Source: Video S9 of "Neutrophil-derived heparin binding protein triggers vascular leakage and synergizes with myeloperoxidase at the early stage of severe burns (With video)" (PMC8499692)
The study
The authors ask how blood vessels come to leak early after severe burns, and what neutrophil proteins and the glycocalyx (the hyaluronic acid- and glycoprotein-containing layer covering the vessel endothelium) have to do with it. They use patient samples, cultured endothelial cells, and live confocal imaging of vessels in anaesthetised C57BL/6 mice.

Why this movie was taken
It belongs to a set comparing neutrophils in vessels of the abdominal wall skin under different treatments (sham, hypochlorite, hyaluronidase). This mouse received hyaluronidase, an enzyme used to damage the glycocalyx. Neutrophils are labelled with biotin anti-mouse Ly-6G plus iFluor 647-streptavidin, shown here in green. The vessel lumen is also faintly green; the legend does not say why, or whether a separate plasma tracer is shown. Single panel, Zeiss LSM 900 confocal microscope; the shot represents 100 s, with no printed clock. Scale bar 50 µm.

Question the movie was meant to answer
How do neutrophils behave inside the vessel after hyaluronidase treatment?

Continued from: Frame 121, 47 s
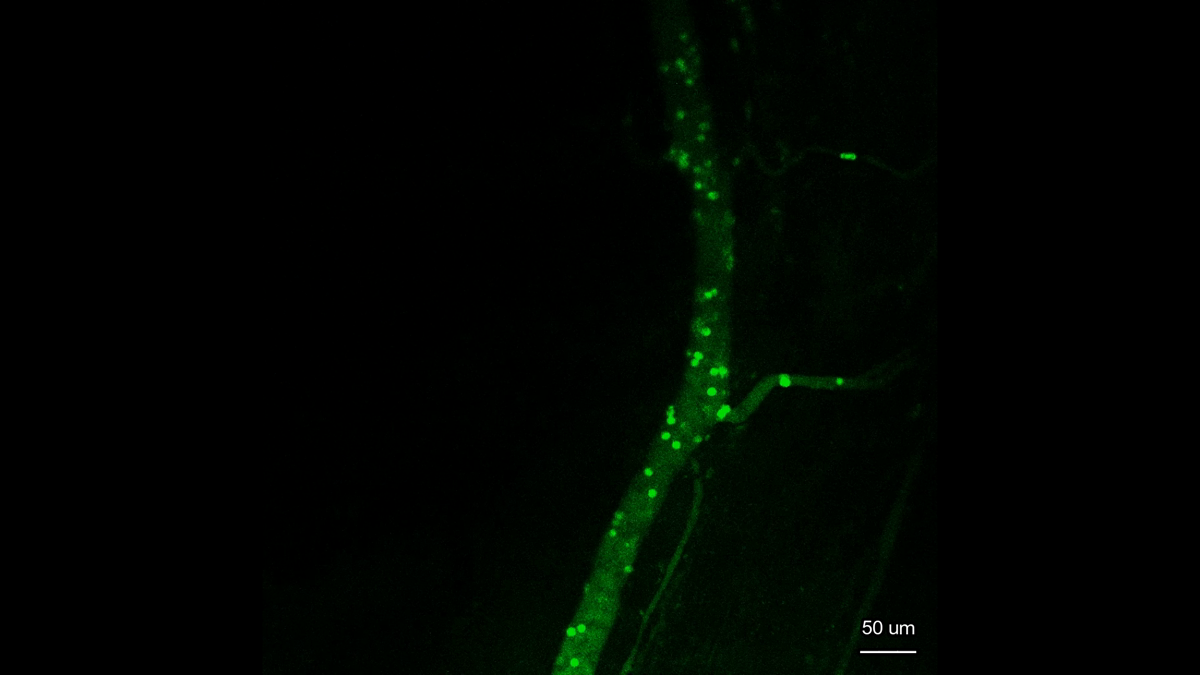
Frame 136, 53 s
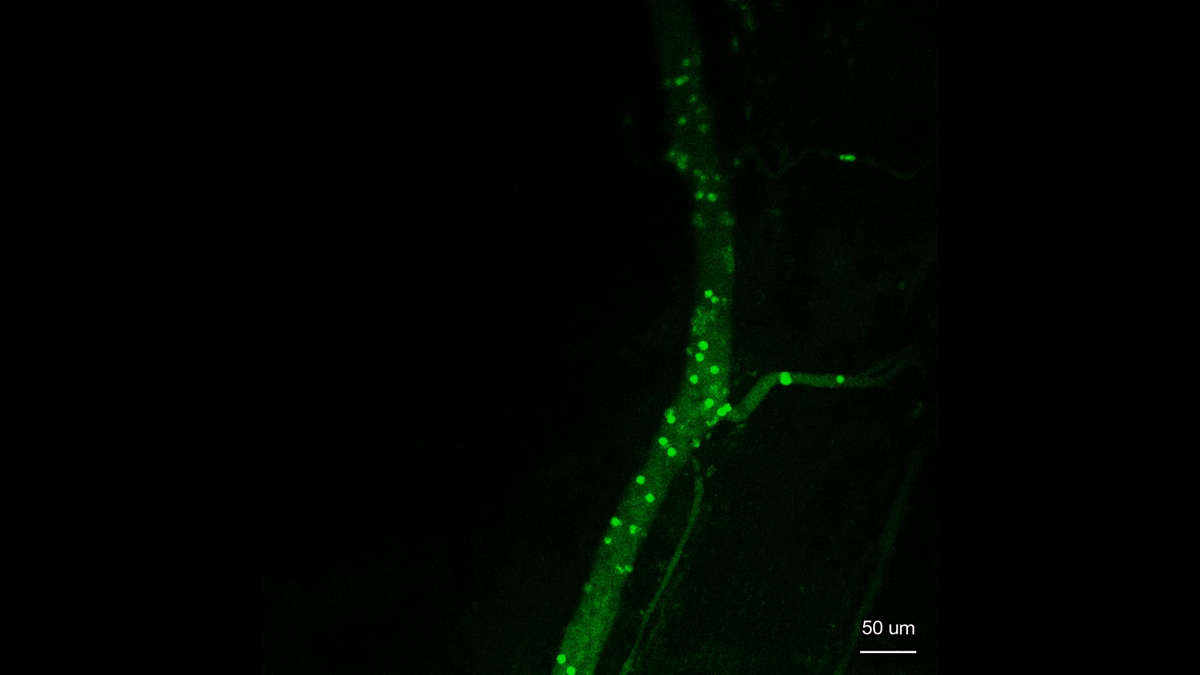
The venule's neutrophils are now mostly creeping, so slow rolling dominates, with release still differing from cell to cell. Upstream of the branch mouth, several advance about 11-15 µm in 6 s (roughly 2 µm/s), while the inner neighbour of one touching pair scarcely moves as its partner leaves within the first 2 s. Past the mouth, neutrophils in file slip only about 5-10 µm, fitting near-balance between selectin bond formation and rupture, perhaps with integrins adding a brake.

Faster transit continues alongside this. Two more neutrophils appear downstream within the last 2 s, probably arriving in weak contact with the wall or entering the focal plane. In the far segment, two trailing cells close on a leader within about 2 s, and one of the three then leaves view.

The elongated neutrophil in the capillary has not advanced for 6 s, favouring lodging over a momentary pause, though whether it blocks flow is unclear. The mouth pair and the branch's cells stay arrested; none visibly emigrates.

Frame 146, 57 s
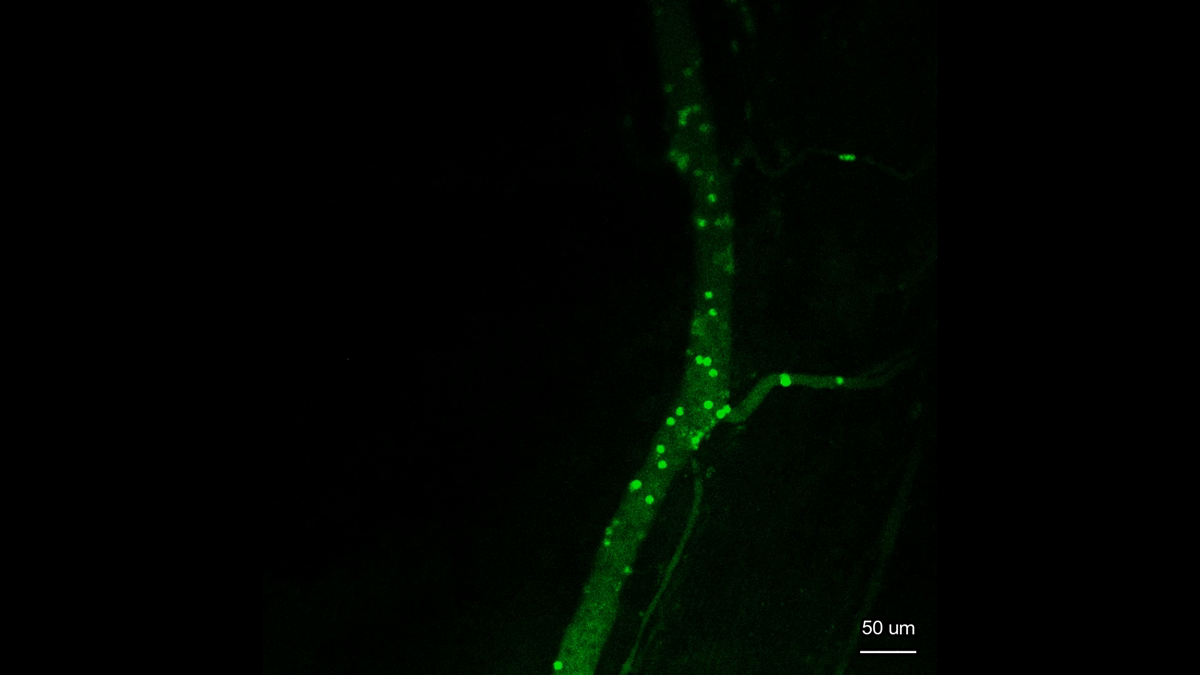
Neutrophils are exchanging partners along the venule wall, which again points to release set cell by cell. Upstream, one of two side-by-side cells hardly moves while the other rolls about 24 µm away, mostly in the last 2 s. Nearer the branch mouth, a trailing neutrophil slides about 14 µm and draws level with a nearly stationary neighbour, so it is probably passing on its own bonds rather than being pushed.

Opposite the mouth, a neutrophil rolls about 30 µm, fast then slower, and stops beside an arrested cell whose former partner has gone. That partner may be the dim cell that appears roughly 45-50 µm downstream and then joins another, implying a brief loss of tight contact. A patchy, dim group, already faintly present at the mouth, slides along the wall just past it and brightens by the end; it may be several neutrophils rolling partly out of focus, too indistinct to call capture.

The lodged capillary neutrophil, the mouth pair and the branch's cells hold; none visibly emigrates.

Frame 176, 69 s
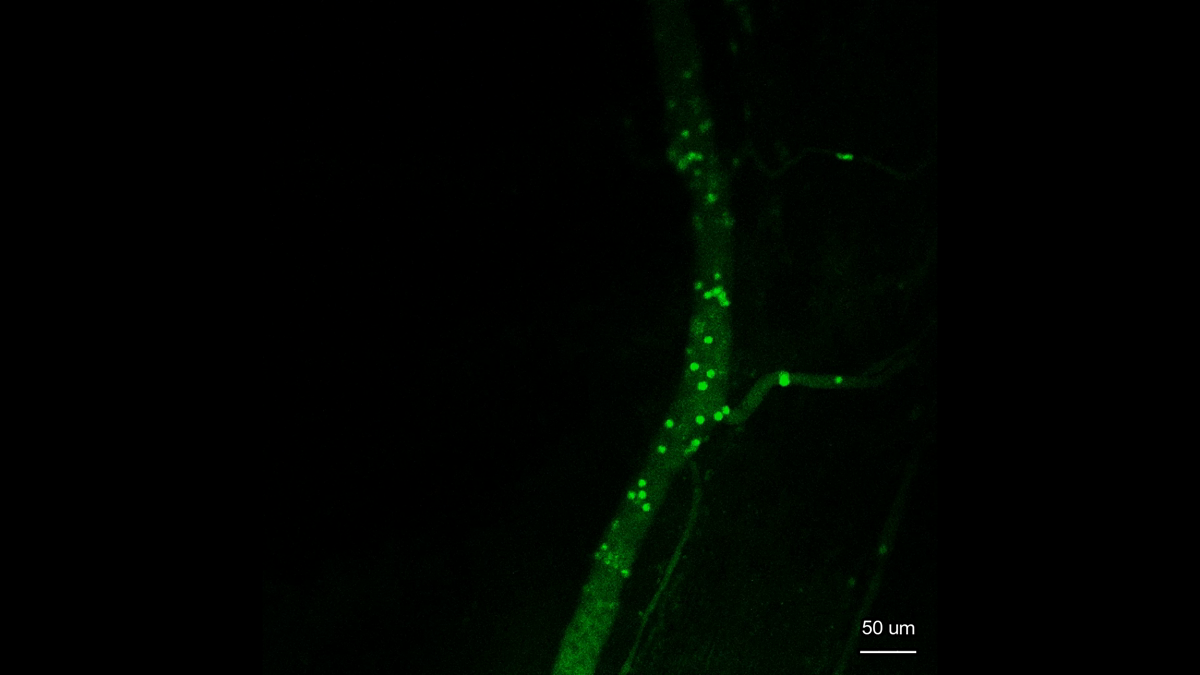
Rolling neutrophils are piling up faster than they leave at one point on the venule, where a cell that stays put for 12 s becomes a collection site. From about 63 s, four or more others arrive upstream of the branch mouth, mostly along the branch-side wall, and gather around it. The single cell probably adds drag or brief tethering. A neutrophil just downstream creeps about 25 µm, so local flow has not stopped.

Opposite the mouth, a trailing neutrophil draws level with an arrested one, skirts it and rolls on (about 37 µm in all), so contact again fails to hold. Past the mouth, two rollers cover 32-34 µm and slow beside two slower cells. Through them a patchy, dim group slides about 70 µm between 61 and 69 s (near 9 µm/s), probably loosely associated neutrophils rolling partly out of focus.

One or two neutrophils stay behind at the wall just past the mouth, held there since about 63 s; adhesion is likely, but longer retention is unproven. The lodged capillary neutrophil, mouth pair and branch cells persist; none visibly emigrates.

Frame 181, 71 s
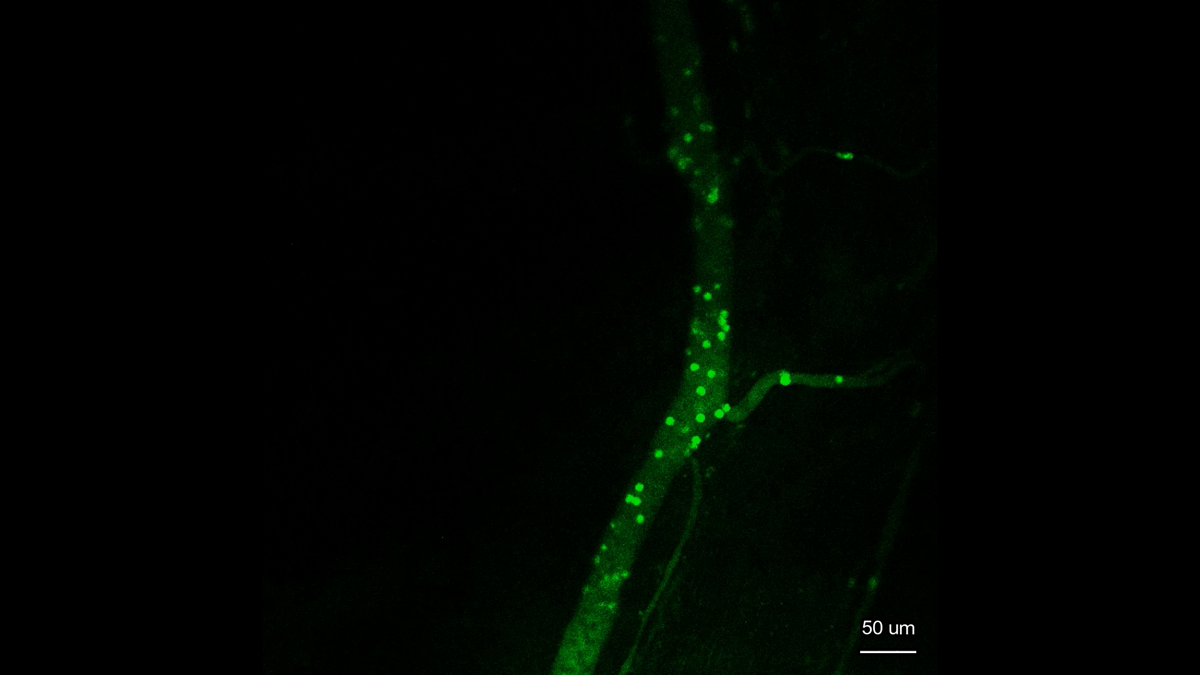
The pile-up upstream of the branch mouth gives way within about 2 s, so the neutrophils collecting there were delayed rather than captured. One cell holds its place while about four others are now strung along the branch-side wall some 25–30 µm downstream, an average near 15 µm/s. Their nearly simultaneous departure fits a shared local change, such as relief of crowding or a brief rise in shear on weak selectin bonds. Downstream neutrophils creep only about 5 µm, or stay put, which argues against a flow surge along the whole venule.

Farther upstream, another wall cluster loses one or two cells, which probably joined a neutrophil about 35 µm on. Past the mouth, one of a group of four slips about 11 µm ahead as two others close into contact. In a separate narrow vessel, a neutrophil apparently moves about 30 µm.

The neutrophils just past the mouth remain held, strengthening the adhesion reading. The mouth pair, branch cells and lodged capillary neutrophil hold; none visibly emigrates.

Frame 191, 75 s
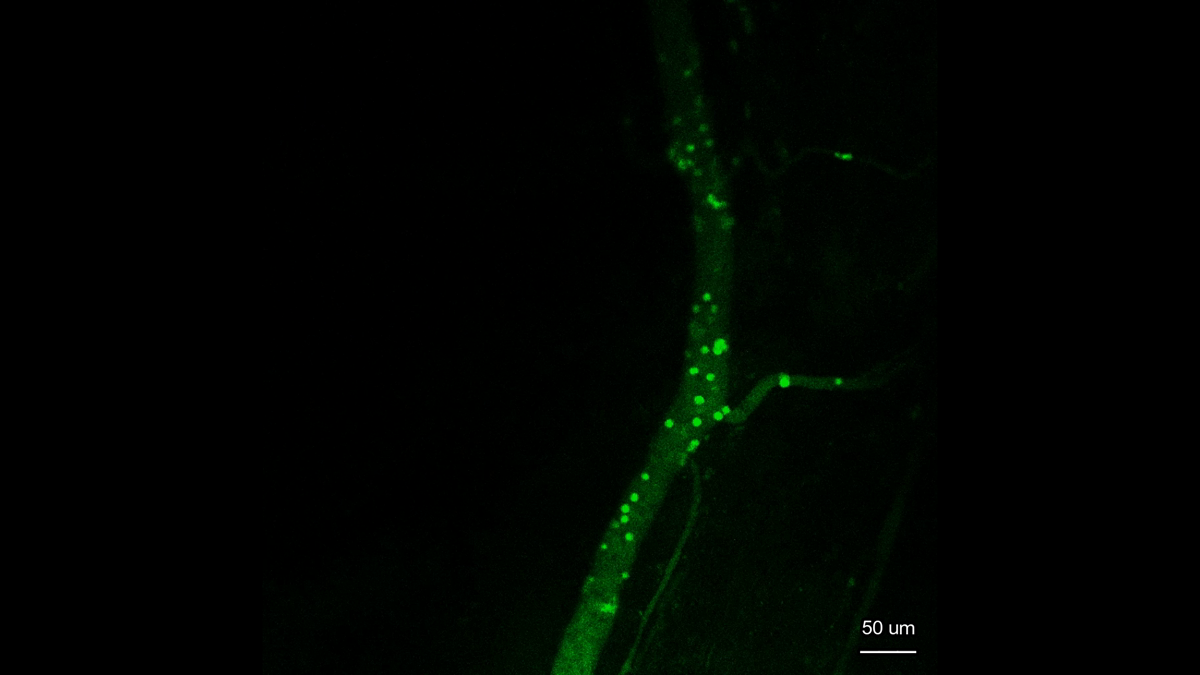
The neutrophils released from the upstream pile-up regroup at a new site, so crowding recurs as rollers close on one another. The string along the branch-side wall has compacted into a tight clump by 73 s; over the 4 s its rear cells advance about 26 µm, mostly in the first 2 s, and the front ones about 13 µm. Drag, brief tethering or a stickier patch of endothelium could explain the slowing.

Farther upstream, two neutrophils roll about 18-20 µm past a central cell that stays, again pointing to cell-specific bonds. Past the mouth, one rolls about 23 µm, mostly early, then creeps. Ahead of it, a touching pair separates into file along the wall, and their leader moves about 18 µm, mostly late. Because these bursts are not synchronous, a single flow surge is an unlikely cause.

In the separate narrow vessel, one neutrophil leaves view by 73 s while its neighbour remains. The mouth pair, the cells just past it, the branch cells and the lodged capillary neutrophil hold; none visibly emigrates.

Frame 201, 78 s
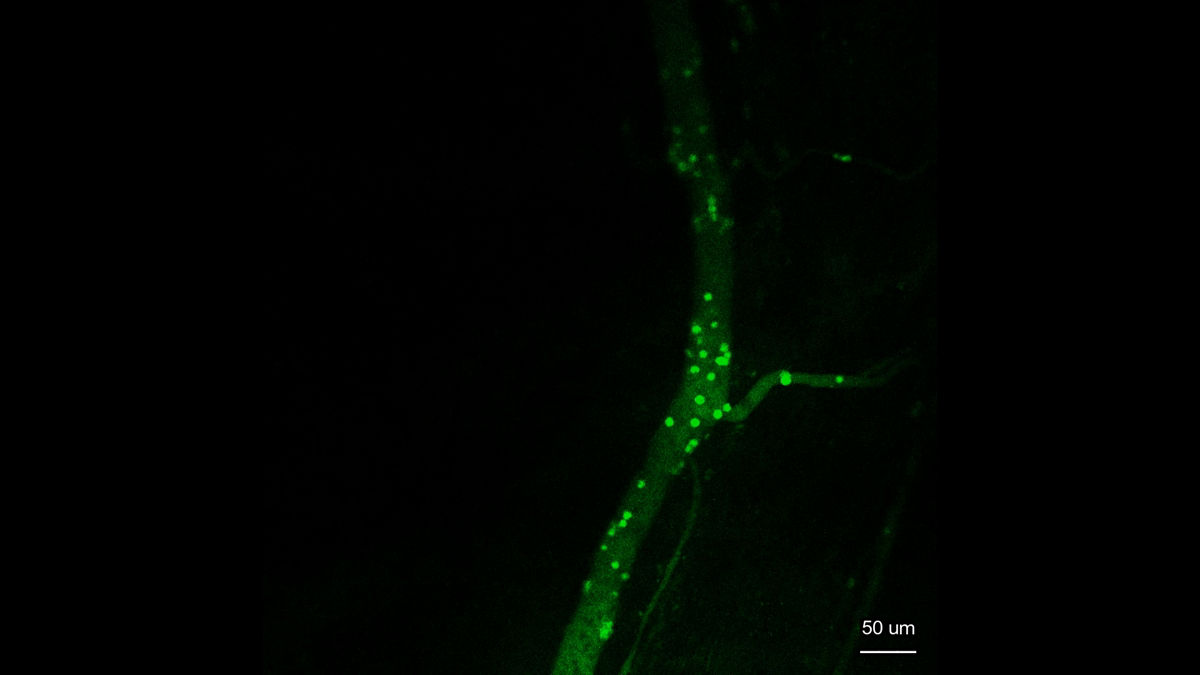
Crowding again proves temporary, as the clump on the branch-side wall loosens. Its leading neutrophils creep about 10 µm, mostly early, while another stays behind, so the clump separates as individual bonds give way. Just upstream, two neutrophils flank one that does not move and roll about 15-19 µm past it, the faster one mostly in the final 2 s. Neighbours in nearly the same flow still release independently.

In the far segment, one neutrophil rolls about 28 µm (roughly 7 µm/s) between two that hold their places. Behind it, neutrophils close up, then draw out along the wall, although crowding makes their identities uncertain. Farther on, a bright group advances about 20 µm, mostly early, probably as loosely associated rollers.

A faint neutrophil appears in the separate narrow vessel at the end, while its neighbour there stays put. The mouth pair, branch cells and lodged capillary neutrophil hold, and the two neutrophils just past the mouth shift only a few µm. None visibly emigrates.

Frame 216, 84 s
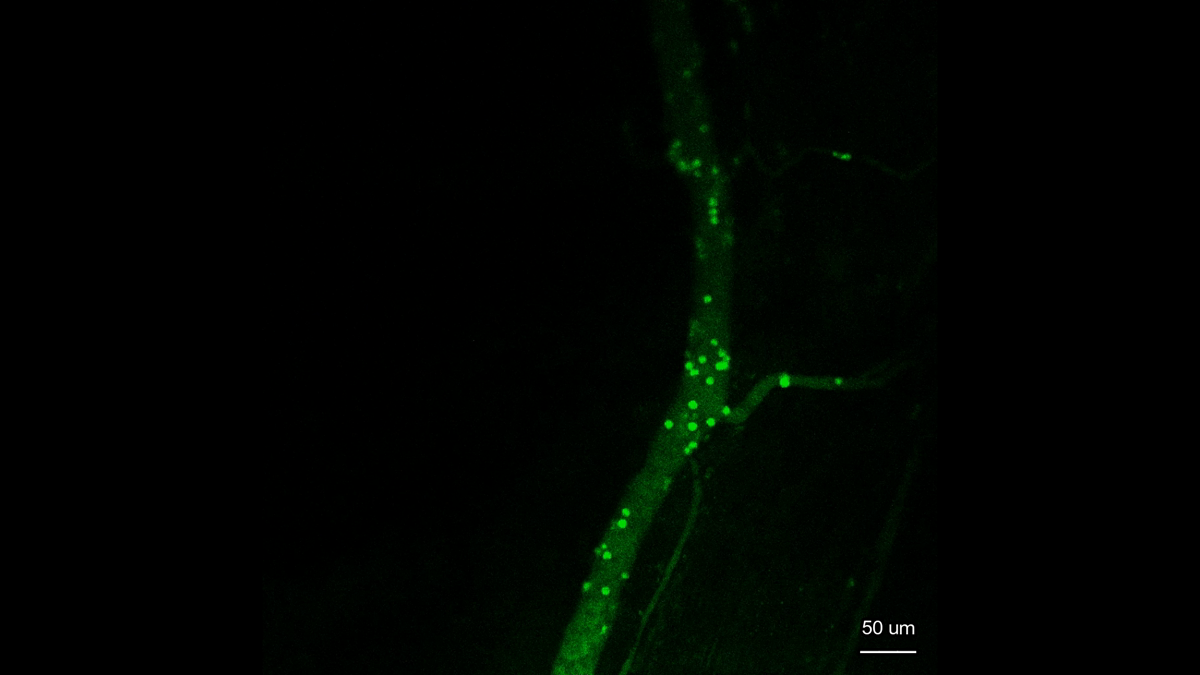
Arrest at the branch mouth now proves partly reversible. One of the pair that has held through all the traffic creeps about 9 µm downstream over 6 s, while its partner does not move, so the two were not equally firmly bound. A gradual creep fits bonds yielding a few at a time, or possibly active crawling, rather than abrupt detachment.

Upstream, a wall neutrophil rolls about 33 µm at 5-6 µm/s on average and draws up beside one that stays put. Past the mouth, a neutrophil rolls about 28 µm, nearly all before 83 s, and stops behind an almost stationary cell. Ahead of it, another moves about 30 µm, mostly after 80 s, so these releases are again not synchronous. The bright downstream group rolls out of view.

The faint neutrophil in the separate narrow vessel is gone. The two cells just past the mouth have now held for about 20 s, and the branch cells and lodged capillary neutrophil remain; none visibly emigrates.

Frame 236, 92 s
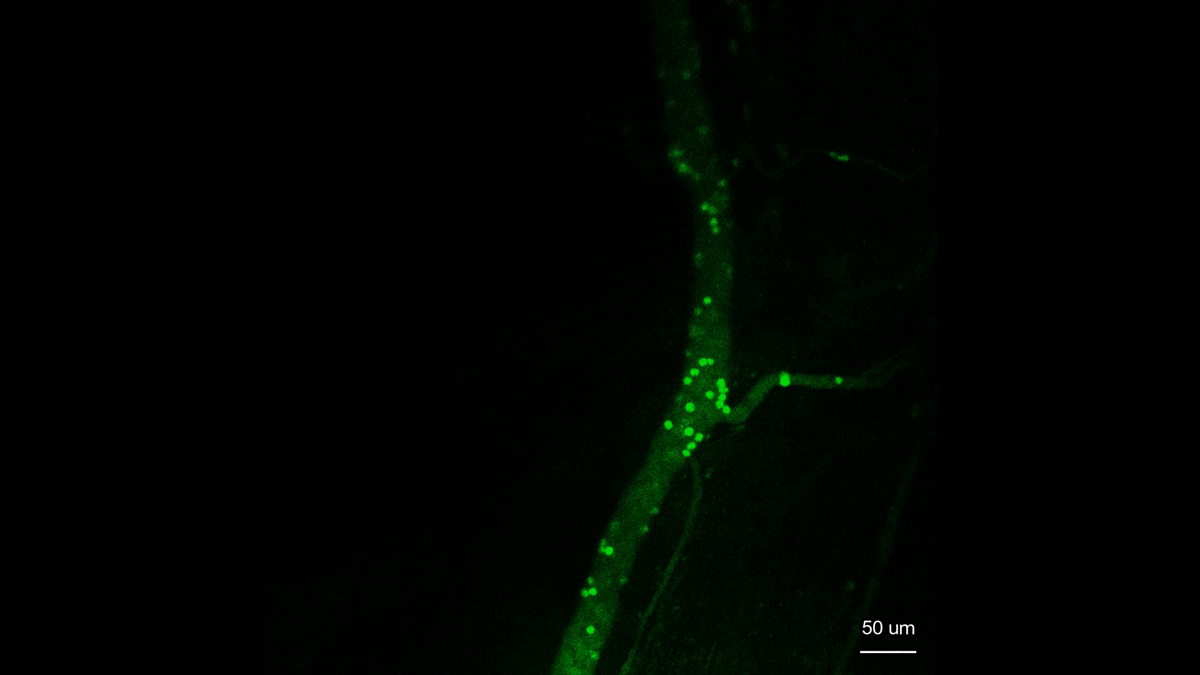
The neutrophils crowded upstream of the branch mouth release and queue again, so arrested cells keep acting as temporary brakes. The branch-side wall group barely advances until 88 s, then about four cells roll roughly 25-30 µm, most of it by 90 s (near 10 µm/s), and form a file behind the mouth-pair member that still holds. The other member of that pair slips a further 17 µm or so, mostly after 88 s, and settles against the two cells just past the mouth. Its firmer hold has therefore given way, probably to rolling rather than slow crawling.

On the opposite wall, one neutrophil slides about 13 µm past a fixed neighbour. These late moves could share a brief rise in shear, but nearby cells stay put, so bond strength must still differ from cell to cell. In the far segment, a neutrophil rolls about 33 µm and stops beside a wall cell that has shifted only about 5 µm.

The lodged capillary neutrophil and branch cells remain; none visibly emigrates.

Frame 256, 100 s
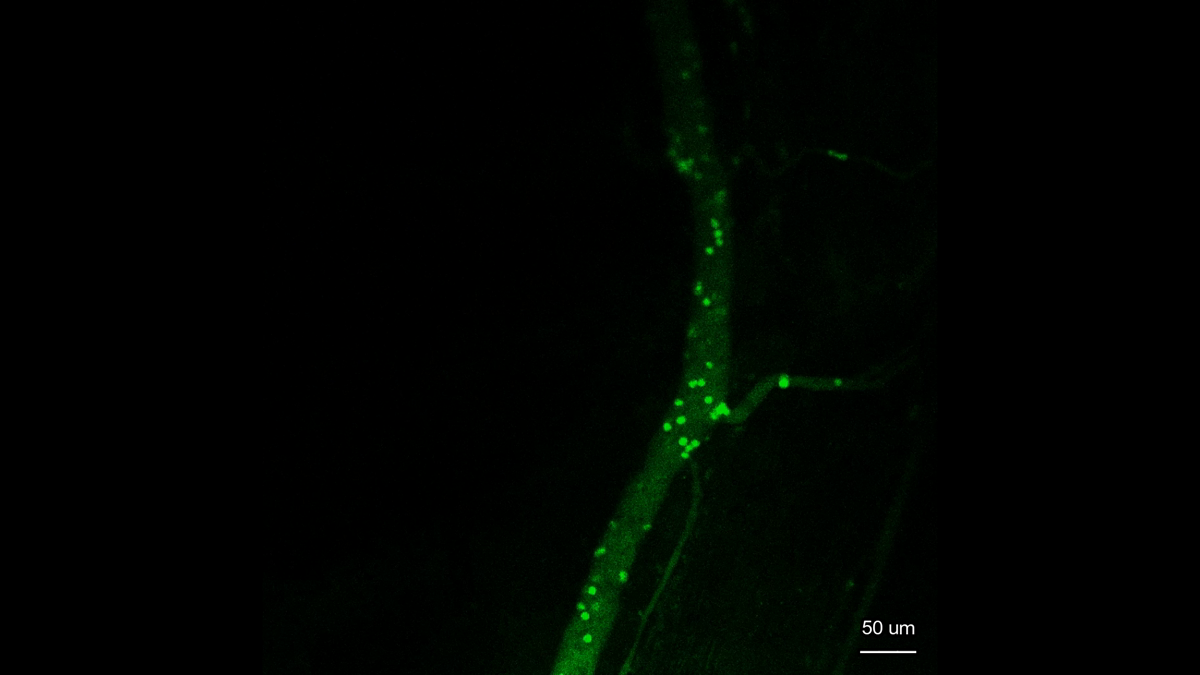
The neutrophil that still holds at the branch mouth again acts as a brake. The file behind it packs into a tight clump, its rear cells advancing about 20 µm, mostly by 98 s. Whether the clump lasts is unknown, as earlier ones loosened.

On the opposite wall, cells slide about 10-20 µm past an arrested neighbour. Upstream, one rolls about 39 µm (5 µm/s on average) in uneven steps, passing companions that creep 10-12 µm. In the far segment, one rolls about 27 µm by 96 s, stalls, then covers about 14 µm in the last 2 s and stops beside a nearly stationary cell. The neutrophils just past the mouth and in the branch shift little. The lodged capillary cell persists but is drawing out: its leading end has crept farther than its rear since it lodged, so it is probably inching into a tight lumen.

Over 100 s, then, neutrophils slow-roll, pause and sometimes arrest, without visible emigration; one cell between the walls and one opposite the mouth never let go. This fits endothelial adhesion molecules being accessible, but only a matched sham comparison can credit hyaluronidase.

